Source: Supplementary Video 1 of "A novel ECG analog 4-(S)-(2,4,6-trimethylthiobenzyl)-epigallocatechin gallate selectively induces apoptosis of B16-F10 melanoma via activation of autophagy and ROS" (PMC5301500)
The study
The authors synthesise analogues of the tea polyphenols ECG and EGCG, screen them for effects on autophagy, and study one of them, JP8, in cultured cancer and normal cells and in mice.

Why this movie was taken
It is the control without JP8, to be compared with a second movie of cells given 20 µM JP8 for 12 h. Living B16 mouse melanoma cells were infected with an adenovirus carrying mRFP-GFP-LC3, a tandem reporter of the autophagy protein LC3. By the methods, control cells got the solvent DMSO for 12 h before imaging. Green is GFP, which is quenched in acidic lysosomes; red is mRFP, which is more stable there. Autophagosomes should therefore look yellow (both signals) and autolysosomes red. Single merged panel, 25 frames; images were taken every 5 s and the movie plays at 4 frames per second. No clock or scale bar is visible in the two frames checked.

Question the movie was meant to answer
Without the compound, what colour are the LC3 spots, and do their number, position or colour change during filming?

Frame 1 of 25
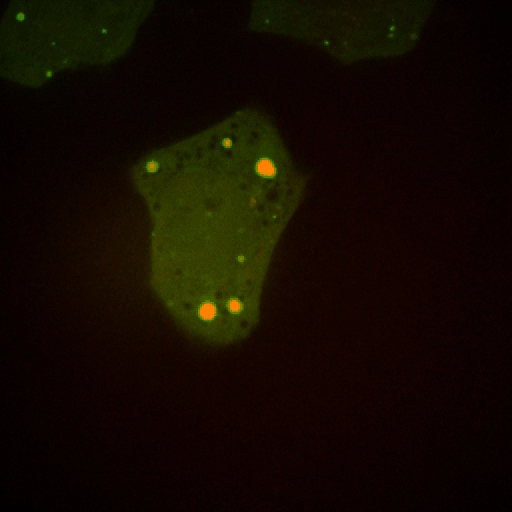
These B16 melanoma cells carry out autophagy: a membrane closes around cytoplasm to form an autophagosome, which then fuses with lysosomes so its contents can be degraded. LC3 normally sits free in the cytosol until it is lipidated onto the forming membrane. On the tandem reporter, both fluorophores shine in a neutral autophagosome, while acid after lysosomal fusion quenches GFP and leaves mRFP. This solvent control asks how many LC3 structures untreated cells hold, and whether they move or acidify over about two minutes.

Most reporter in the central cell looks unconjugated, filling cytoplasm and nucleus with a diffuse haze. Only a handful of bright bodies stand out, mainly in the peripheral cytoplasm, and they keep GFP along with mRFP, so they are not fully quenched autolysosomes. GFP reaches the display ceiling in all five and mRFP does so in the largest three, so their mRFP-rich cores and GFP-rich rims need not be real layers, and partial acidity cannot be judged from hue. They are large relative to the cell for single autophagosomes and could be clusters or aggregates of overexpressed LC3. Small, faint mRFP-weighted patches beside the nucleus may be autolysosomes. The neighbours hold small puncta that look GFP-dominated, but roughly as much as the diffuse reporter around them, as neutral LC3 structures would. Dark, reporter-excluding compartments are probably vesicles, lipid droplets or melanosomes. Overall, this suggests few LC3 structures and little clear acidification, though one frame cannot measure flux.

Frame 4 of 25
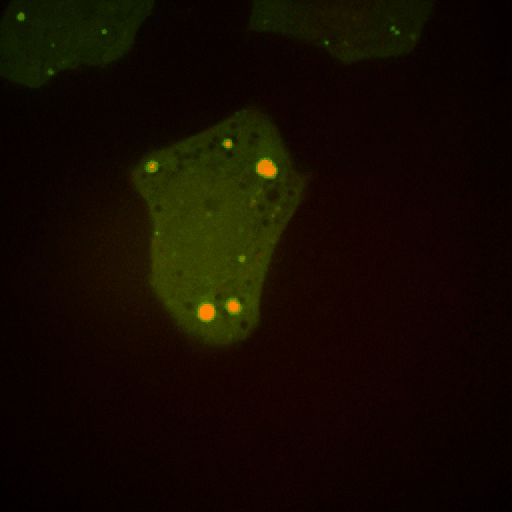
Over these 15 seconds the untreated cell keeps the same few large LC3 bodies: none visibly forms, disappears or fuses, and each shifts by only a small fraction of its own width. Such confinement fits large bodies held by crowded cytoplasm and cytoskeleton, whether autophagosome clusters or LC3 aggregates. Smaller structures are livelier. Faint puncta among the dark compartments beside the nucleus rearrange between frames, and two puncta in a neighbouring cell change their relative positions, probably through local jostling or short motor-driven steps; no long-range run toward the nucleus is evident.

The two smaller peripheral bodies show slightly more distinct mRFP cores but retain their GFP rims, a change too slight to separate acidification from GFP bleaching or a focus shift. One patch I called a possible autolysosome goes from mRFP-weighted to GFP-weighted and partly back, so its hue is weak evidence of acidity: movement between channel exposures could produce it.

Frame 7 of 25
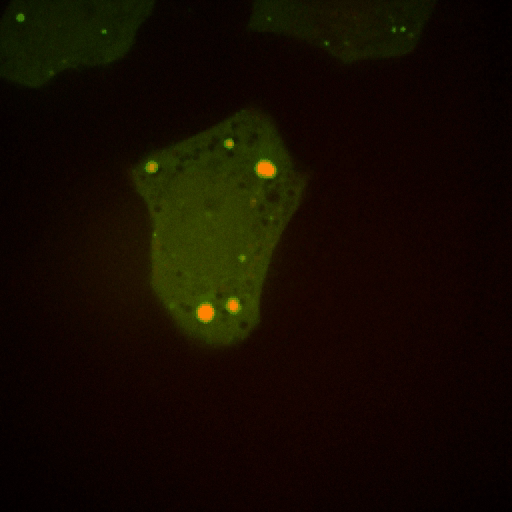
The untreated cells' LC3 pool stays nearly constant over these 15 seconds: the central cell's five prominent bodies keep their places and GFP rims, with no fusion or clear loss of GFP. The slightly more distinct mRFP cores I noted in the two smaller bodies have not strengthened, which weakens acidification as the cause. The diffuse reporter also looks slightly less mRFP-weighted, perhaps from mRFP bleaching.

Small structures still move. In one neighbour, two adjacent GFP-rich puncta separate progressively while one stays nearly still, so they are distinct, perhaps one being carried in short motor-driven steps. A punctum at the other neighbour's margin dims abruptly, and a faint one becomes visible near the central cell's lower edge. Movement through the focal plane explains both better than degradation or formation; autophagosome assembly generally takes minutes.

The patch beside the nucleus again alternates between GFP- and mRFP-weighted, confirming its hue as unreliable evidence of lysosomal fusion.

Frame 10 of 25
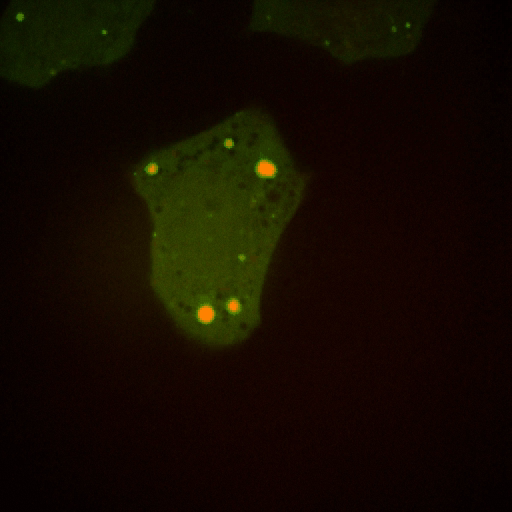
The untreated cells keep a nearly fixed stock of LC3 structures: the five prominent bodies in the central cell stay separate and keep their GFP, with only small drifts. The uppermost body's mRFP core dims while that of the upper side body brightens. GFP is at the display ceiling in both cores, so this says nothing about acidity; opposite changes fit each body shifting in focus.

Transport continues slowly in the neighbour, where the moving punctum keeps drawing away from its nearly stationary partner by a similar distance every 5 seconds. Repeated displacement in one direction favours carriage by motors or flow over random jostling. If the central cell is roughly 30–40 µm long, the speed is about 0.05–0.07 µm/s, well under typical continuous microtubule runs, so the load is probably dragged slowly or partly tethered. Nearby, a broad, faint punctum with more mRFP for its GFP than the others slips a short way inward from the margin and fades almost to background, probably leaving focus. The two move in opposite directions, so drift of the whole cell moves neither.

The faint punctum near the central cell's lower edge fades again, while a small GFP-weighted one appears at the cell's side tip and persists. Passage through focus suits both, although a new LC3 structure at the tip cannot be excluded. The patch beside the nucleus turns GFP-weighted once more, so no lasting lysosomal quenching is evident there.

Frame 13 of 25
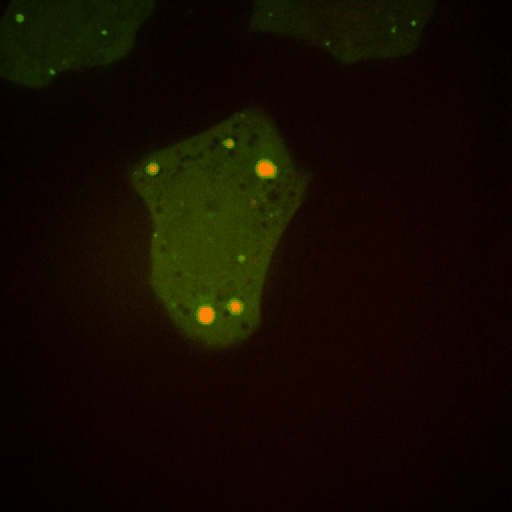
The untreated cells keep the same LC3 stock. The central cell's five large bodies persist without fusing and retain GFP; the smaller of the lower pair edges away from its partner, and its core looks slightly less mRFP-weighted. Mild mRFP bleaching or a focus change probably explains this; with GFP at the display ceiling there, the hue cannot report acidity.

In the neighbour, the moving punctum keeps separating from its slower partner. Its displacement is spread across successive 5-second intervals rather than made in one jump, so any pauses are probably brief; slow motor-driven carriage under drag, or drift with the surrounding cytoplasm, would fit.

The punctum at the other neighbour's margin brightens again where one had dimmed. Both markers had fallen and now return together, supporting my view that it left the focal plane rather than being quenched or degraded. The patch beside the nucleus becomes mRFP-weighted and stays so for three consecutive frames. It could be an autolysosome, but its earlier alternation prevents calling this new acidification.

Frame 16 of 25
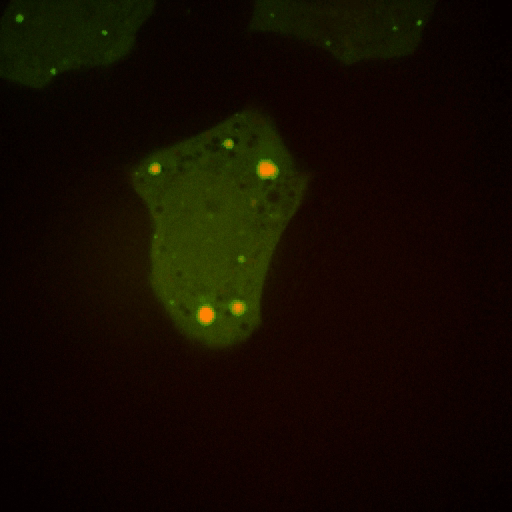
The untreated cells again keep their large LC3 bodies without fusion or loss of GFP, while small-scale transport continues. In the neighbour, the travelling punctum draws further from its partner and now nears the cell margin. The margin itself hardly moves, so drift of the whole cell cannot explain it. Outward travel would suit a plus-end motor such as kinesin, if microtubules radiate toward the edge, but local cytoplasmic flow remains possible. In other cultured cells, acidic LC3 vesicles moved outward more often than neutral ones (PMC8732932); this punctum still carries GFP.

In the central cell, the smaller lower body also edges further from its partner, so the two are separate structures. The upper side body starts to creep inward from the cell's tip while the outline there stays put, so it moves through the cytoplasm rather than with the edge.

The patch beside the nucleus stays mRFP-weighted throughout, extending the run I noted earlier to about 25 seconds. This persistence makes a genuine autolysosome more plausible, although its GFP was not seen to fade steadily. The faint GFP-weighted punctum at the lower edge reappears and another among the dark compartments brightens briefly, then dims, fitting movement through focus better than assembly or quenching.

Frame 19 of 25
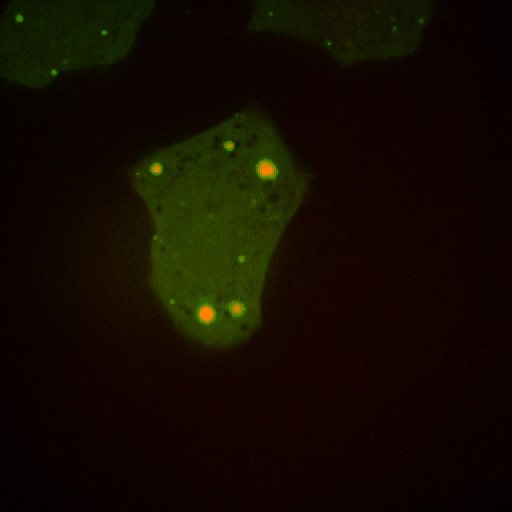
The untreated cells still neither gain nor clear large LC3 bodies, and the GFP rims persist. The smaller lower body has reversed and edged back toward its partner, so its earlier separation looks more like back-and-forth jostling in a crowded cytoplasm than directed transport; the two remain unfused. Its core has clearly lost mRFP, which bleaching or a focus change would explain; GFP there is at the display ceiling, so acidity cannot be read. The upper side body, by contrast, keeps creeping inward from the cell's tip.

In the neighbour, the travelling punctum stalls for about 5 seconds beside the cell margin, then turns to follow it at first slowly, dimming in both markers as it turns. A faint punctum near its former partner becomes clearer. Both brightness changes probably reflect movement through the focal plane, since no merging or splitting is seen. A stall and turn at the edge would suit the end or bend of a microtubule, or a change in local flow.

The patch beside the nucleus stays mRFP-weighted, though fainter by the end, so it remains a candidate autolysosome. The punctum at the lower edge dims and returns within 10 seconds, too fast for degradation and reassembly of an autophagosome.

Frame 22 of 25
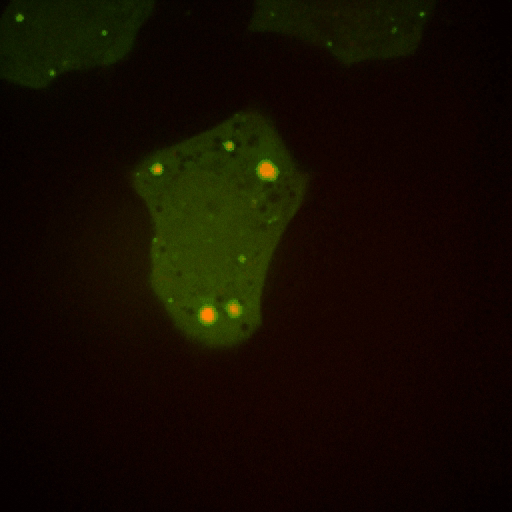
The untreated cells keep the same large LC3 bodies, still GFP-rimmed, while the lower pair draws closer together without fusing. The larger one now shifts as well, so both are loosely confined. The smaller one's core regains a little mRFP weight, so my earlier bleaching explanation fits less well than focus changes.

In the neighbour, the travelling punctum brightens again, consistent with a return to focus, and moves steadily along the cell margin instead of farther outward. It may be following microtubules that bend beneath the cortex, or cortical flow; simple outward kinesin transport no longer explains the whole path.

The patch beside the nucleus fades and loses its mRFP weighting by the end, weakening the case for an autolysosome. GFP-weighted puncta among the nearby dark compartments become clearer and persist for about 10 seconds. New LC3 structures are possible there, but movement into focus is likelier.

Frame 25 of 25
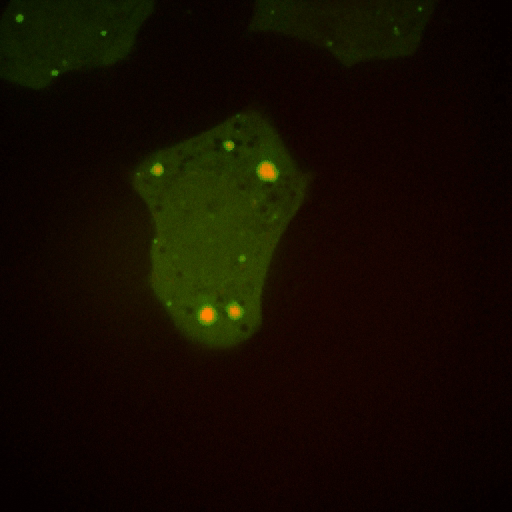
The untreated cells end with essentially the LC3 stock they began with: five large, GFP-retaining bodies in the central cell, and no fusion, formation or clearance. The smaller lower body creeps again and opens its gap to its partner slightly, as loose confinement predicts. Its core gains mRFP weight while the upper side body's core loses some. Such opposite changes fit individual focus shifts better than bleaching or coordinated acidification.

In the neighbour, the travelling punctum keeps its direction and speed but draws away from the margin, which slants outward ahead of it, and dims in the last frame. It therefore no longer hugs the cortex: a microtubule that only passes close to the edge would explain the path better than cortical flow. Its former partner lengthens into a two-lobed shape, perhaps two puncta lying together; one dividing cannot be excluded. The central cell's lower-edge punctum only jitters back and forth, showing no directed transport.

The puncta among the dark compartments fade to one faint spot, probably leaving focus. The patch beside the nucleus is mRFP-weighted again, so the loss I reported was temporary; it remains only a candidate autolysosome. Two minutes thus show few LC3 structures and local motion, but are too short to measure autophagic flux.

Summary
Autophagy encloses cytoplasm in an LC3-coated membrane, which then fuses with lysosomes for degradation. In the tandem reporter, acid quenches GFP while mRFP persists. Over two minutes (0–120 s), these solvent-treated B16 cells kept most visible reporter diffuse in cytoplasm and nucleus. The central cell held five prominent bodies throughout, all retaining GFP. None formed, fused or cleared; the lower pair drifted apart until about 80 s, then together and slightly apart again, as loosely confined cargo would, while the upper side body crept inward from the cell's tip from about 60 s. Small puncta were more mobile: in one neighbour, a punctum left its partner by about 30 s, reached the cell margin at a steady 0.05–0.07 µm/s (if the central cell is 30–40 µm long) by 75 s, stalled about 5 s, turned along the margin and finally drew away from it. Others dimmed and returned within seconds, probably crossing the focal plane. One mRFP-weighted patch beside the nucleus fluctuated, remaining only a candidate autolysosome. The diffuse reporter lost roughly 30% of its mRFP above background while GFP held steady, so mRFP probably bleached. Whether the large bodies are autophagosome clusters or LC3 aggregates remains unresolved.

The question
Partly answered. Untreated cells show few LC3 spots: the five prominent bodies carry GFP and mRFP (frames 1–25), while most small puncta look GFP-weighted, much like the diffuse reporter around them. Only faint patches lean toward mRFP, and the best one changed hue (frames 1–11 and 20–25). The large-body count stays at five; apparent small-punctum counts vary with focus. Large bodies jostle or creep, and a neighbour's punctum travels (frames 7, 13, 19, 25). mRFP in the cores fluctuates, but GFP there sits at the display ceiling, so a partial GFP loss would be hidden. These observations suggest little visible acidification, but clipped cores, mRFP bleaching and few cells prevent a firm conclusion. Two minutes cannot measure flux, and this movie alone cannot show JP8's effect.

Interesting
First, large bodies look mRFP-rich inside whereas small puncta look GFP-weighted. Much of this may be display: GFP is clipped in the large bodies while mRFP keeps rising, and the neighbours' puncta match their own cytoplasm. Partly acidified older compartments remain possible, with low confidence. Unclipped separate channels, then bafilomycin A1, would decide.

Second, the neighbour's punctum runs outward, stalls, turns along the margin and then leaves it. I am confident of the path, not its mechanism: a microtubule bending near the edge fits the departure better than cortical flow. Faster imaging with labelled microtubules, then nocodazole or actin inhibition, would separate these.

Third, the central cell has brighter diffuse reporter and much larger bodies than its neighbours. Expression level might drive aggregation, although three cells, two cropped, give weak evidence. In autophagy-deficient HeLa cells, unlipidated LC3 joins p62 aggregates, giving fewer, larger LC3 structures (PMC6625982), so large bodies need not be autophagosomes. Titrating virus dose, lipidation-defective LC3 (G120A), p62 and endogenous LC3 staining, and electron microscopy would test this.

